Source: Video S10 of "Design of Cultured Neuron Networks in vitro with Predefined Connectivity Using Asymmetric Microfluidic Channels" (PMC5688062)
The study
The authors plate dissociated hippocampal neurons from embryonic (E18) mice in two chambers of a PDMS microfluidic chip, called Source and Target, joined by microchannels 5 µm high. The channels are chains of asymmetric segments (zig-zag, spine or triangle shapes) linked by narrow bottlenecks and designed to favour growth from Source to Target. They test how channel shape affects neurite growth and activity between the chambers.

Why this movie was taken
It is one of the time-lapse recordings of neurites inside the channels. It is unlabelled phase contrast (×20 objective), with no fluorescent marker. The segments look like the zig-zag type, whose backward-pointing side "horns" are meant as traps for neurites coming from the Target side. The segments narrow towards the right, so the Target side is probably on the right; this is not labelled. The general protocol was one image every 20 min, from 24 h after plating to day 10; the exact period, segment size and scale of this movie are not given.

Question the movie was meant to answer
How do neurites move through the segments, side traps and bottlenecks, and in which directions do they grow over time?

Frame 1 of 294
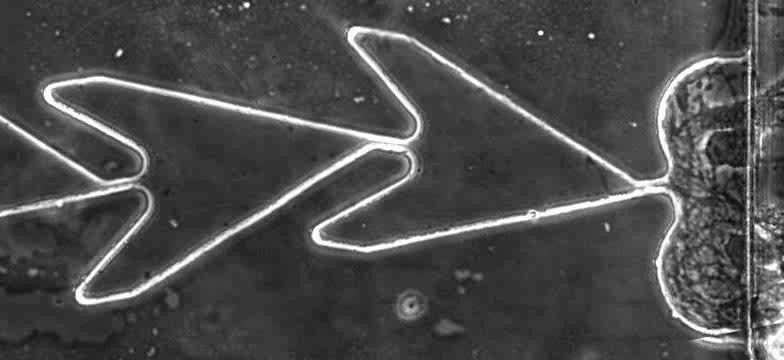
Hippocampal neurons in the adjoining chamber, probably the Target, have already sent processes into the rounded, two-lobed vestibule at the channel mouth, and a first one has slipped past the bottleneck. A dense, fine mesh fills much of the vestibule, probably neurites and their flattened growth cones, perhaps with some glial processes, which phase contrast cannot tell apart; smooth patches suggest floor not yet covered. Cell bodies cannot be made out there, and in general somata enter 5 µm-high channels far less readily than neurites do.

A neurite advances by its growth cone: actin-driven filopodia and lamellipodia probe the surface, adhesion lets the cone pull, and microtubules consolidate the shaft behind it. In other confined cultures, axons tend to follow edges and avoid turning by more than 90 degrees (PMC11497309), probably because bundled microtubules resist sharp bending. The zig-zag segments exploit this. Neurites coming from the Source should be funnelled into each bottleneck, whereas those emerging from a bottleneck in the opposite direction may follow the wall into a backward-pointing horn and stall.

At present, one thin, short process lies across the narrow tip of the first segment and touches the upper wall, and the rest of that segment and the next show no resolvable neurites, although one hugging the bright walls could be hidden. The growth front therefore stands just beyond the last bottleneck, ready to test the traps from the probable Target side. Growth direction cannot be read from one frame.

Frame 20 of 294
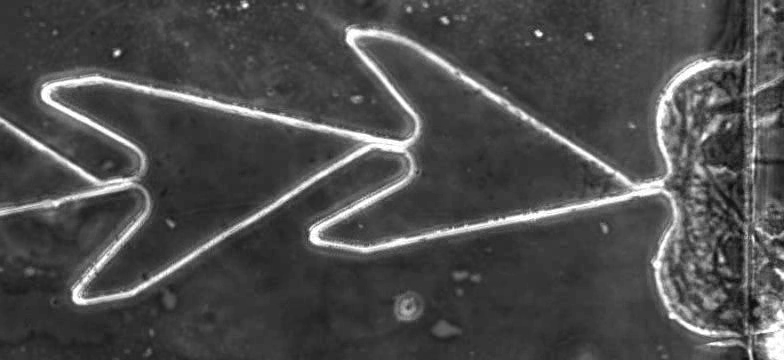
A growth cone from the probable Target makes a first run along the upper wall of the first segment and then loses most of it. The thin process in the segment's tip lines up with that wall early on, and by the middle of the interval it is a dark, branched strand reaching about a quarter of the way along; soon afterwards it shrinks to a short, pale tuft near the bottleneck. The wall therefore guides the cone as the trap design predicts, but the shaft was probably not yet stabilised by microtubules, so tension pulled it back. No neurite is seen in a side horn, so the traps remain untested.

The neurites in the vestibule are remodelling and beginning to bundle. From about the middle of the interval, the fine mesh between the two smooth patches gives way to straighter, darker strands running obliquely between the chamber edge and the bottleneck. Neurites probably adhere to one another and straighten under growth-cone tension, although side-by-side growth could look the same. The mesh encroaches on the lower smooth patch, while the upper one persists and a process along its margin, continuous with the chamber, thickens.

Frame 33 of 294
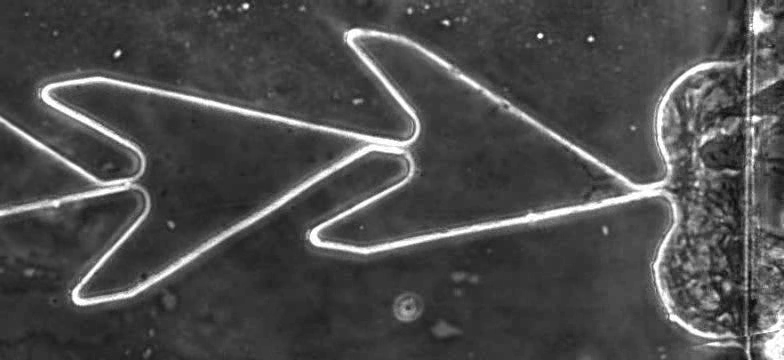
The neurites in the vestibule are still reorganising rather than settling into stable tracts. The oblique strands between the smooth patches break up early in the interval into a finer mesh, so the bundling I described was at least partly transient. Adhesion between neurites was probably too weak or too short-lived to hold them together, although flattened processes sliding over them could also hide the strands. The mesh now covers most of the lower smooth patch. The upper patch keeps its place and its sharp, scalloped border, so it may be a flattened cell rather than bare floor, as I had assumed.

Beyond the bottleneck, growth cones are regaining the ground lost earlier. The pale tuft gives way late in the interval to short, dark, branching processes that are still there at the end, some near the upper wall and some turning toward the lower one. Farther along, a small dark bead settles on the upper wall, more than halfway to its horn, and stays; it may be a varicosity on a neurite hidden in the wall's halo, or attached debris. No neurite visibly reaches a horn. In the chamber, a rounded, granular cell beside the mouth shifts away, so the cells themselves are moving too.

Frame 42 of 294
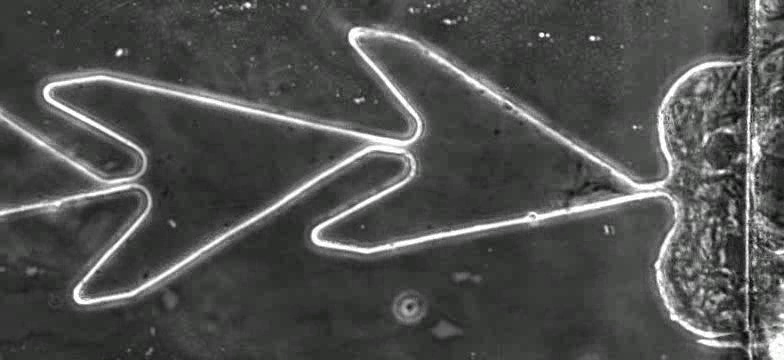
Growth cones beyond the bottleneck now hold their position instead of fading away. Dark, branched processes stay visible in the segment's tip throughout the interval, and by the end they look denser and reach slightly farther from the bottleneck, mainly near the lower wall. Microtubules are probably starting to stabilise some branches, so the repeated loss of ground I described may be easing. No neurite is seen in either horn.

In the vestibule, neurites keep rearranging: a strand running down to the upper smooth patch sharpens mid-interval, then blurs. The patch keeps its border until the very last step, when it is abruptly smaller and rounder, the mesh becomes finer, and the neighbouring chamber cells change. Specks outside the channel are doubled in that frame, so a recording gap or shift probably compresses slower remodelling into one jump. The patch could be a contracting flattened cell, or bare floor being covered by neurites; this step cannot separate them.

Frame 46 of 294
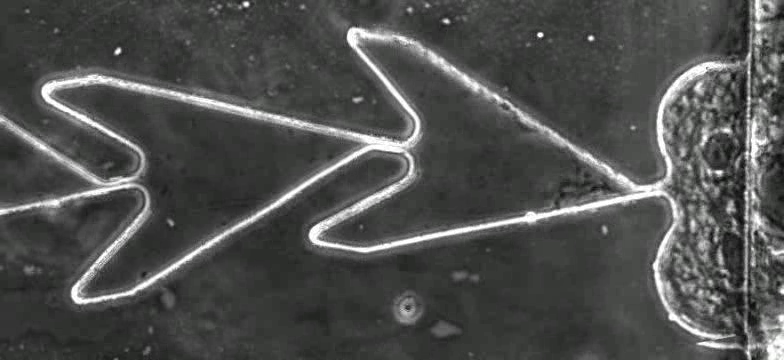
The smooth patch in the upper lobe now looks more like part of a cell than bare floor. It keeps the compact, rounded outline it took at the previous step, with bright arcs above and below, and darker spots become visible inside it mid-interval and persist. This fits a nucleus with nucleoli inside a flattened cell, or a small cell body that has squeezed into the vestibule; without a label, neuron and glia cannot be told apart. A fainter dark oval appears in the lower lobe and may be a second one. So the vestibule probably holds cells as well as neurites, and some of the mesh may be their own cytoplasm and processes.

Beyond the bottleneck, the branched processes stay dark and rearrange slightly near the lower wall but gain no clear ground; their softer look at the end coincides with blurred walls. Holding position supports partial stabilisation, with growth cones still probing. Neither horn visibly contains a neurite.

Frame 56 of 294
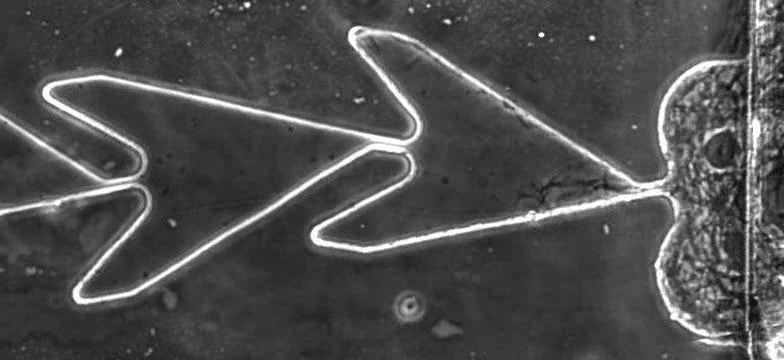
Growth cones beyond the bottleneck are now gaining ground. The branched processes move forward in small steps along the lower wall from early in the interval, and late on thin twigs extend ahead of them and are still there at the end, so the front stands about one and a half times as far from the bottleneck as before. A dark, continuous stem links them back to it, so microtubules have probably consolidated a shaft there while actin-driven tips keep exploring ahead.

A second neurite is probably following the upper wall. From mid-interval, short dark twigs point off that wall near the base of the upper horn, and dark marks break the wall's halo up to the bend there. They change from frame to frame and no shaft is resolved, but the bead that has sat farther back on the wall since earlier fits a hidden neurite. If so, this neurite has reached the trap's entrance unseen.

In the vestibule, the rounded body keeps its place and central dark spot, supporting a nucleus or small soma. Around it, the mesh becomes more strand-like while the lower oval grows harder to distinguish, so it remains uncertain as a cell.

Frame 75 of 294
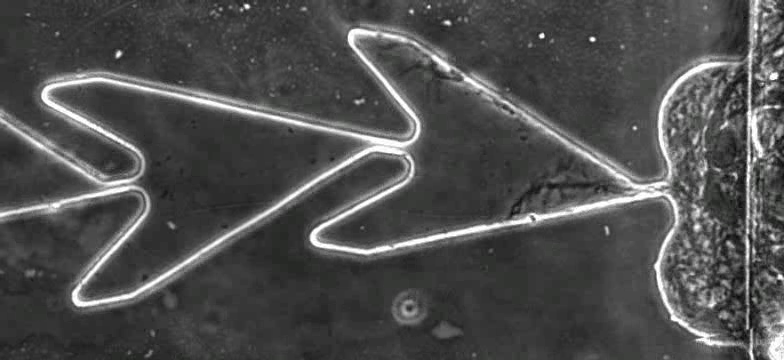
A neurite now appears to be entering the upper trap, which makes the second neurite I only suspected convincing. Dark material along the upper wall grows more conspicuous near the horn's base mid-interval, and late on fine twigs fan out from there into the horn's mouth. This fits a growth cone that was guided by the wall, with its stiff microtubule shaft favouring a straight path, and is now splaying filopodia and small branches where the space opens. The shaft is still partly hidden by the wall's halo, and whether the cone stalls or turns back towards the next bottleneck remains open.

The lower neurite gains less: its branches repeatedly rearrange and its tip edges along the lower wall, while the stem persists.

In the vestibule, a smooth sheet with a sharp margin emerges around the rounded body and extends towards the lower lobe, replacing mesh. The body is therefore probably the nucleus of a spreading flat cell, perhaps glial, rather than a compact soma.

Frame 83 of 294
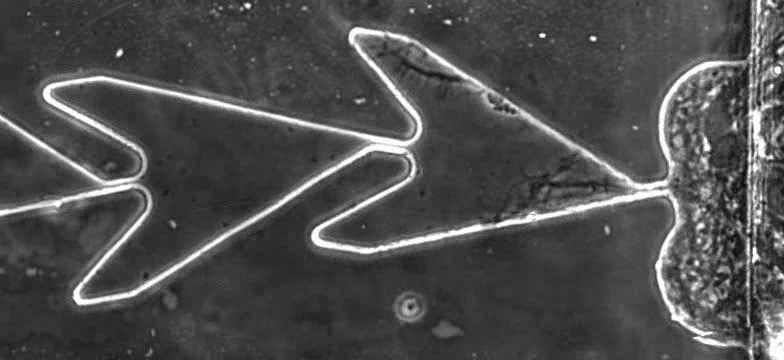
The upper neurite is pushing deeper into the trap instead of turning towards the next bottleneck. From about mid-interval its dark trunk thickens at the horn's mouth, and by the end fine branches run towards the blind end, while short side twigs point into the open segment. Microtubules have probably entered and stabilised this stretch, so the wall is still steering growth as the trap design intends. Stalling is not yet shown, and the side twigs leave an escape possible. A dark, beaded cluster also enlarges on the wall behind, perhaps a varicosity or a new side branch.

The lower neurite is branching more than it is advancing: several strands now diverge from the bottleneck and spread away from the lower wall, though additional neurites arriving alongside it would look the same.

In the vestibule, the smooth sheet withdraws from the lower lobe early on, and a smooth oval emerges above the rounded body. The flat cell is probably shifting its lamella rather than spreading steadily, as I implied; a second cell is also possible.

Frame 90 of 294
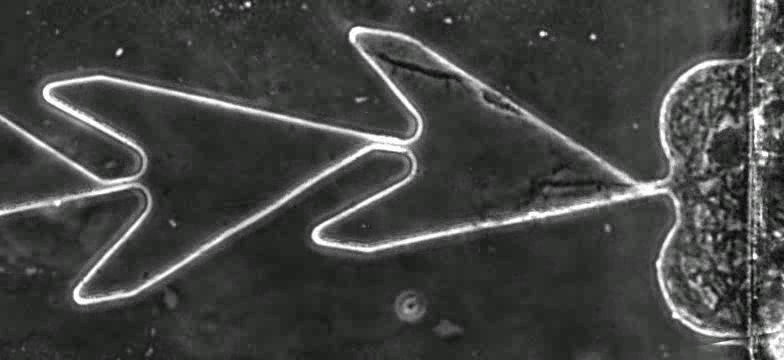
The upper neurite is consolidating inside the trap rather than going farther. Its trunk stays dark and continuous, with its tip against the horn's inner wall, while fine twigs come and go along it and few remain at the end. Microtubules probably now fill this stretch as exploratory branches are pruned. This is the first hint of stalling, though still short of the blind end.

The lower neurites keep a fan of changing branches until the last step, when only short parallel strands and wall-hugging material stay clear. Branches may have retracted or zippered together, but the whole image softens at this step, so thin ones could simply be lost from view.

In the vestibule, a second flat cell probably lies above the rounded body. Its smooth area gains a sharp margin, shrinks toward the chamber edge, and is replaced by mesh at the end. Meanwhile a bright cap grows between the two and the lower body darkens, as expected if cell edges detach and thicken during contraction. Two lobes of one cell remain possible.

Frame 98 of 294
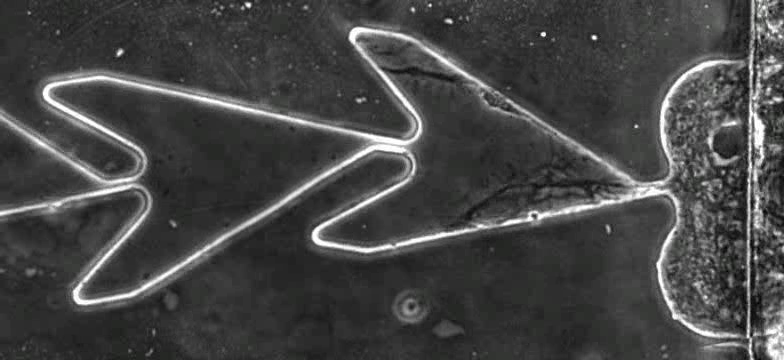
The lower neurites are spreading into the open segment. A fan of strands reappears early and persists; one arches away from the bottleneck and bends back to the lower wall, with fine twigs along it. Their quick return suggests that the loss I noted at the last step was mostly softened focus, not retraction or zippering. Tip advance is modest, so growth cones are probably adding and stabilising branches more than gaining distance.

In the upper trap, the trunk stays against the horn's inner wall, and finer twigs become visible nearer the blind end by the last step. This fits a stalled leading shaft still probing with side branches; none has visibly turned out.

In the vestibule, the smooth body abruptly becomes a round, sharply rimmed disc mid-interval, as the surrounding mesh turns finer and bright material gathers at the adjoining chamber edge. A cell rounding up is possible, but the almost featureless interior weakens my nucleus reading: it could equally be a vacuole, or bare floor ringed by retracted cell edges.

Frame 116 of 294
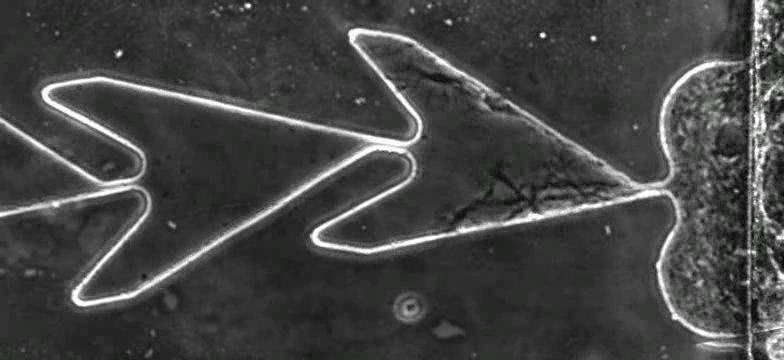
The lower neurites are redirecting their branches rather than gaining distance. The arch seen earlier loses its smooth outline early on, and from mid-interval a forked twig rises away from the lower wall into the open segment and persists, while the foremost tips stay about where they were. Actin-driven side branches are probably leaving the consolidated shafts and being kept where they adhere, so not every neurite is committed to the wall. This branch could reach the next bottleneck, but has not done so.

In the upper trap, the leading shaft remains stalled. Its tip frays into a comb of short twigs against the horn's inner wall, and the trunk looks thinner at the end. This suggests a blocked growth cone splitting into side branches; none clearly escapes.

In the vestibule, the disc stays round, smooth and in place while its bright rim fades. That persistence, without division or respreading, argues against a cell rounding for mitosis; a vacuole or cell-free gap remains more likely.

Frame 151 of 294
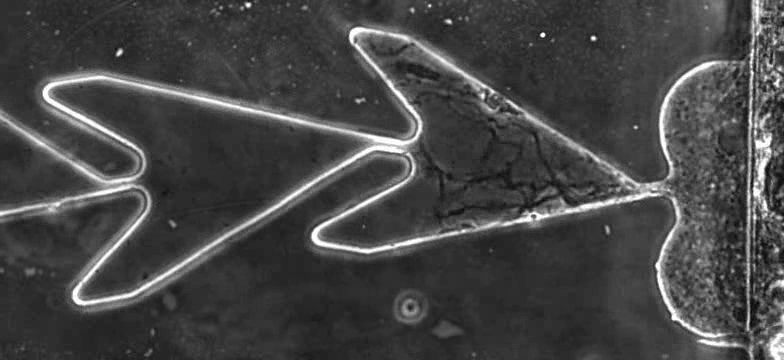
Neurites have left the walls and bridged the open segment, reaching the approach to the next bottleneck. Early on, branches leave the upper wall and the trapped trunk, so that route is no longer simply stalled. The lower neurites meanwhile form an arch whose outer limb thickens. The fastest change comes at the end, when dark, kinked strands join the two groups and one runs beside the rounded wall at the bottleneck's entrance. Growth cones are probably using other neurites as adhesive tracks, and side branches let them bypass the straight path that microtubule stiffness favours. The trap therefore delays and diverts growth rather than blocking it, although no neurite is visible in the next segment.

In the upper horn, a dark spindle appears beyond mid-interval and persists, perhaps a flattened growth cone or thickened bundle, and twigs now approach the blind end. The lower horn shows no clear neurite.

In the vestibule, the disc loses its rim and becomes a faint outline amid finer mesh, so cells or neurites may be covering it, but its identity remains unresolved.

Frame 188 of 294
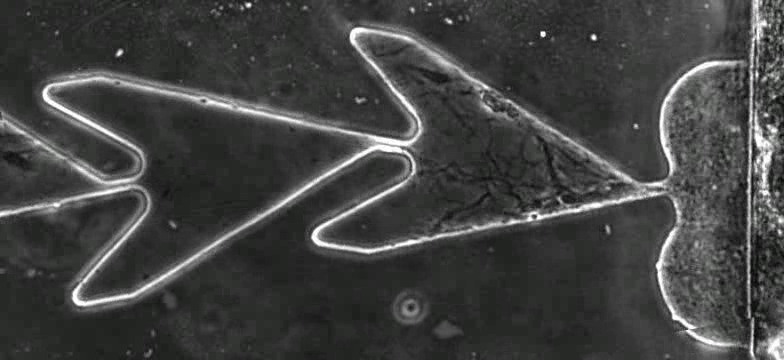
A neurite from the probable Target has passed the first bottleneck and run straight into the trap beyond it. Soon after the interval begins, a small dark growth cone pokes out of the constriction into the next segment and wavers at its mouth for about fifteen frames, while a dark strand still leads into the constriction behind it. Then it attaches to the upper wall and sweeps along nearly all of it in about five frames, its splayed tip visible at each step, and enters the upper horn. The wall evidently steers it, and the long pause before the run suggests that finding an edge to follow, rather than forward growth itself, was the slow step. A continuous shaft stays hidden in the halo, but small beads appear on this wall near the end, probably varicosities or cargo on it.

In the later half of the interval, dark branches also enter view in the segment nearest the Source. They are probably Source neurites arriving with the intended direction, because they appear first at the Source-facing edge while the Target tip is only reaching the horn.

In the first segment, the arch and kinked bridges give way to a finer network. Side branches are probably being pruned and replaced while the spindle in the upper horn stays put. The vestibule disc disappears into mesh, its identity still unresolved.

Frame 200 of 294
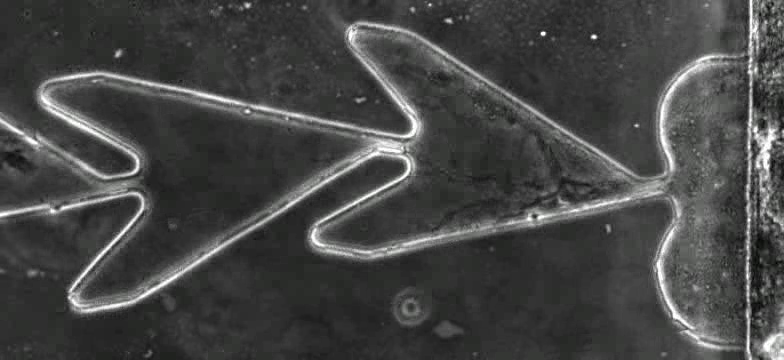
The Target neurite in the second segment now shows no further advance, and material on it moves backward instead. The bead on the upper wall hardly moves at first, then from mid-interval slides in steps toward the first bottleneck, with another small bead between them. As a growth cone has already run along this wall into the horn, the bead is most simply a varicosity or cargo carried back along that hidden shaft, although a retracting branch would look similar. No tip is seen leaving the horn, so the trap is probably holding it for now.

Branches nearest the Source persist and look denser, supporting an established neurite there, but its origin is unproven.

In the first segment, side branches keep being replaced around a persistent kinked trunk. The beaded cluster on the upper wall loosens and stretches toward the vestibule, more like material being redistributed than a fixed varicosity. The abrupt loss of fine twigs, the horn spindle and the vestibule mesh at the last step coincides with doubled walls, so defocus prevents calling it retraction.

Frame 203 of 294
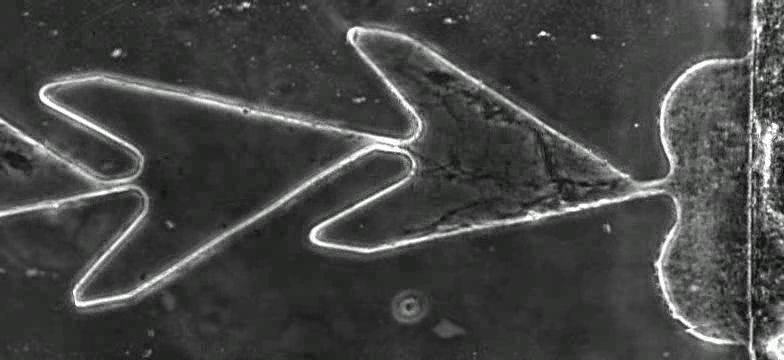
The neurites in the first segment did not collapse. Their kinked trunk, fine side twigs and the dark spindle in the upper horn reappear within a step or two in their former places, so the loss at the end of the last interval was defocus. Such persistence suggests microtubule-supported main shafts, and a thin strand still reaches the rounded wall at the next bottleneck's entrance.

In the second segment, the Target neurite's shaft along the upper wall is briefly glimpsed. A thin, dark, broken line appears inside the wall's halo between the bead and the bottleneck, with a tiny twig beside it pointing into the open space. As focus changes at the same time, this is probably a shaft revealed rather than new growth. The bead's backward slide has stopped, which fits a varicosity or attached cargo better than a continuously retracting tip.

Branches nearest the Source persist without clear advance, and the vestibule mesh returns without a recognisable disc.

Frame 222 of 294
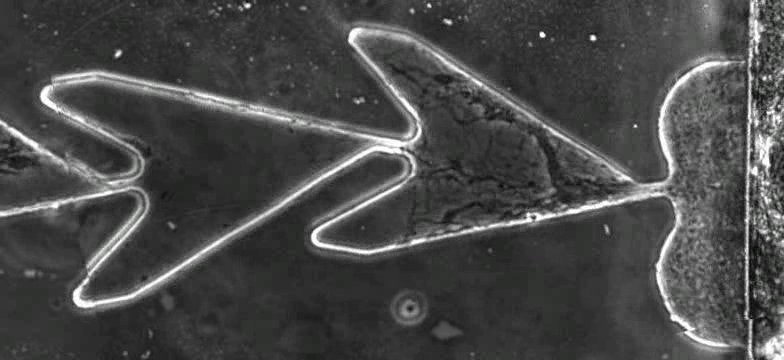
The Target neurite escapes the blind end of the second segment's upper horn, but the horn turns it back rather than letting it through. Early in the interval a dark tip appears in the blind end; over the next eight frames or so it creeps along the horn's inner wall, then rests on the rounded lip beside the far bottleneck, where a short, branched process persists. Its path continues the earlier run along the upper wall, so this is probably the same neurite, which has followed one continuous edge around the horn. In other confined cultures axons tend to avoid turning by more than 90 degrees (PMC11497309), so this tight turn probably explains the long delay inside. The cone has stopped short of the bottleneck.

In the segment nearest the Source, branches become more extended but remain well short of the constriction. The bead on the second segment's upper wall slides again toward the first bottleneck in the last few steps, as expected of cargo or a varicosity on the Target shaft.

In the first segment, the kinked trunk broadens into a more even dark band while side branches fill the open floor. Late on, thin twigs run from the rounded entrance wall toward the lower wall, crossing that segment's lower horn at its mouth without entering it. The vestibule mesh shows no lasting change.

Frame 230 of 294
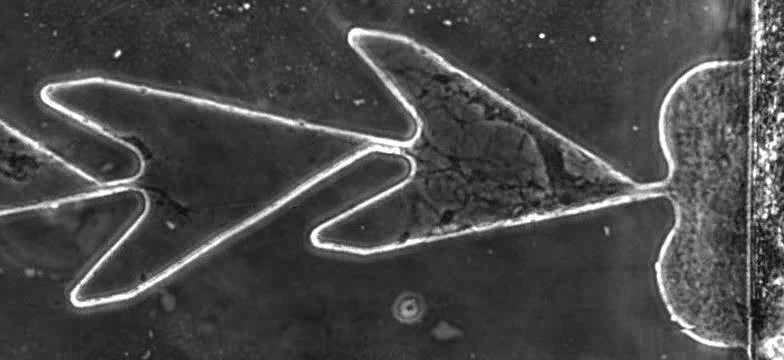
A neurite has emerged from the far bottleneck into the second segment, now the strongest evidence for growth in the intended direction, from the probable Source side. For most of the interval only the Target process on the upper lip is visible; then dark material appears in the mouth of the constriction, and within two steps a small fan of strands reaches obliquely into the open floor. Its stem runs into the constriction, and a clear gap separates it from the process on the lip, so it is unlikely to be a branch of that Target neurite. The shaft behind it, in the segment nearest the Source, is not resolved.

The new strands roughly continue the slope of the previous segment's upper wall instead of rounding the lip, as expected if stiff microtubule bundles carry a growth cone straight on when its guiding wall ends. The branched front is probably several cones, or one cone splitting in open space.

In the first segment, what looked like a kinked trunk is now a broad, even dark band with a pale, sharp-edged sheet on its vestibule side, so it may be a gap between two cell edges rather than a neurite. Twigs keep rearranging near the entrance of the next bottleneck. The wall bead shows no further clear slide, and the vestibule mesh only flickers.

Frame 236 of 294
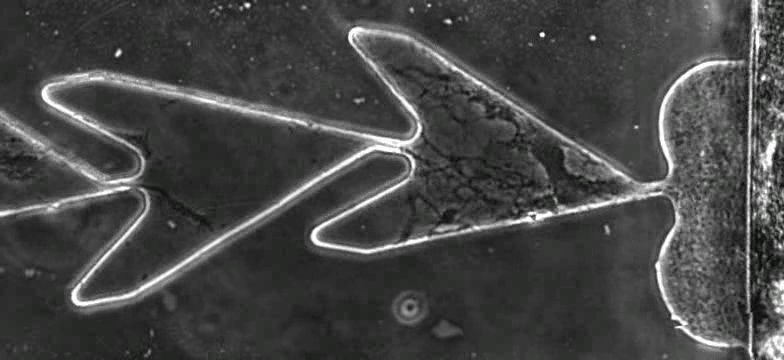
The probable Source neurite keeps growing the intended way, and its tip has now almost crossed the second segment to the lower wall. The tip advances over most steps along one nearly straight oblique line. Its loose fan narrows early into a dark, tapered shaft, then short twigs reappear along the leading part. Microtubules have probably bundled behind the front while actin-driven filopodia keep sampling the floor. This continuous outgrowth from the bottleneck strengthens the Source reading. The next test is the wall, which slopes toward the first bottleneck and should deflect the cone into it. The Target process on the upper lip stays in place, with only a few spiky twigs by the end.

In the first segment, the dark band widens between smooth, scalloped patches that sharpen on either side of it. The band is at least as dark as the empty floor of the next segment, whereas the patches are paler, so it is most likely bare floor exposed as a thin cellular sheet parts and pulls back. A finer strand still bridges its lower end to the wall. The vestibule mesh only flickers.

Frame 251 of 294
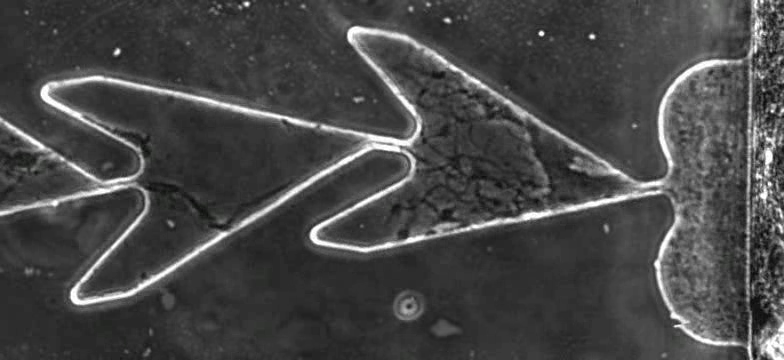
The probable Source neurite has passed its next test: the wall turns it toward the first bottleneck. Its tip reaches the lower wall by mid-interval, then a forked front rises along the wall and a dark shaft follows, covering over half the distance to the bottleneck. Filopodia probably met the wall, and microtubules then invaded the branch whose angle needed the least bending; nothing visibly turns into this segment's lower horn. Late on, the stem near the far bottleneck thickens and bends, perhaps as further neurites join the pioneer. The Target process on the lip does not move on to the far bottleneck; instead it thickens back along the upper horn's inner wall, the route by which it came.

In the first segment, the dark band of exposed floor widens between pale areas with scalloped margins, and the patch near the vestibule shrinks and brightens, as expected of a thin cellular sheet retracting. Finer neurites persist on the sheet's far side, and a dark strand with a rounded foot on the lower wall now stands inside the mouth of that segment's lower horn, so this trap is being entered too. The vestibule only flickers.

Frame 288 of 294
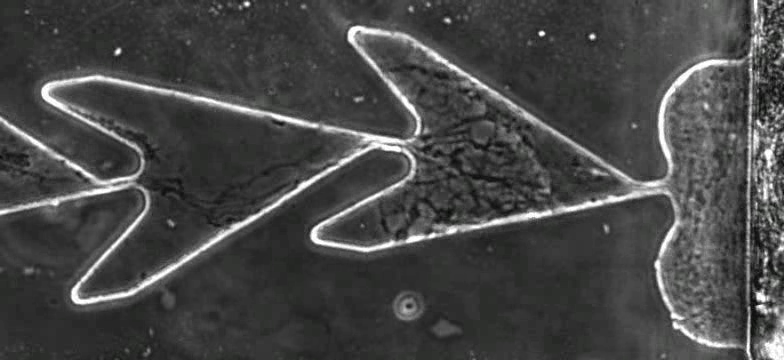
The probable Source neurite has reached the first bottleneck, completing the path the trap geometry was designed to favour. Its front climbs the remaining wall within the first few steps and meets the constriction. Two or three roughly parallel strands then follow its course, one lifted off the wall into the open floor, so followers or collateral branches are probably growing along the pioneer. The second segment's lower horn stays empty, whereas the Target process keeps thickening along the upper horn's inner wall and does not enter the far bottleneck.

In the first segment, a new dark process appears just inside the same bottleneck within about two steps of that arrival, then lengthens toward the vestibule and joins strands fanning from the constriction. This order makes it probable that Source neurites have crossed, but Target neurites already grew there, so their origin is unproven.

The pale remnant near the vestibule shrinks to specks while the scalloped margin hardly moves, supporting retraction or breakdown of a thin cell sheet there. Inside that margin, the mesh coarsens into thicker strands around pale islands, from bundling neurites or gaps opening in the sheet. Strands hold their place in the mouth of this segment's lower horn. The vestibule shows no lasting change.

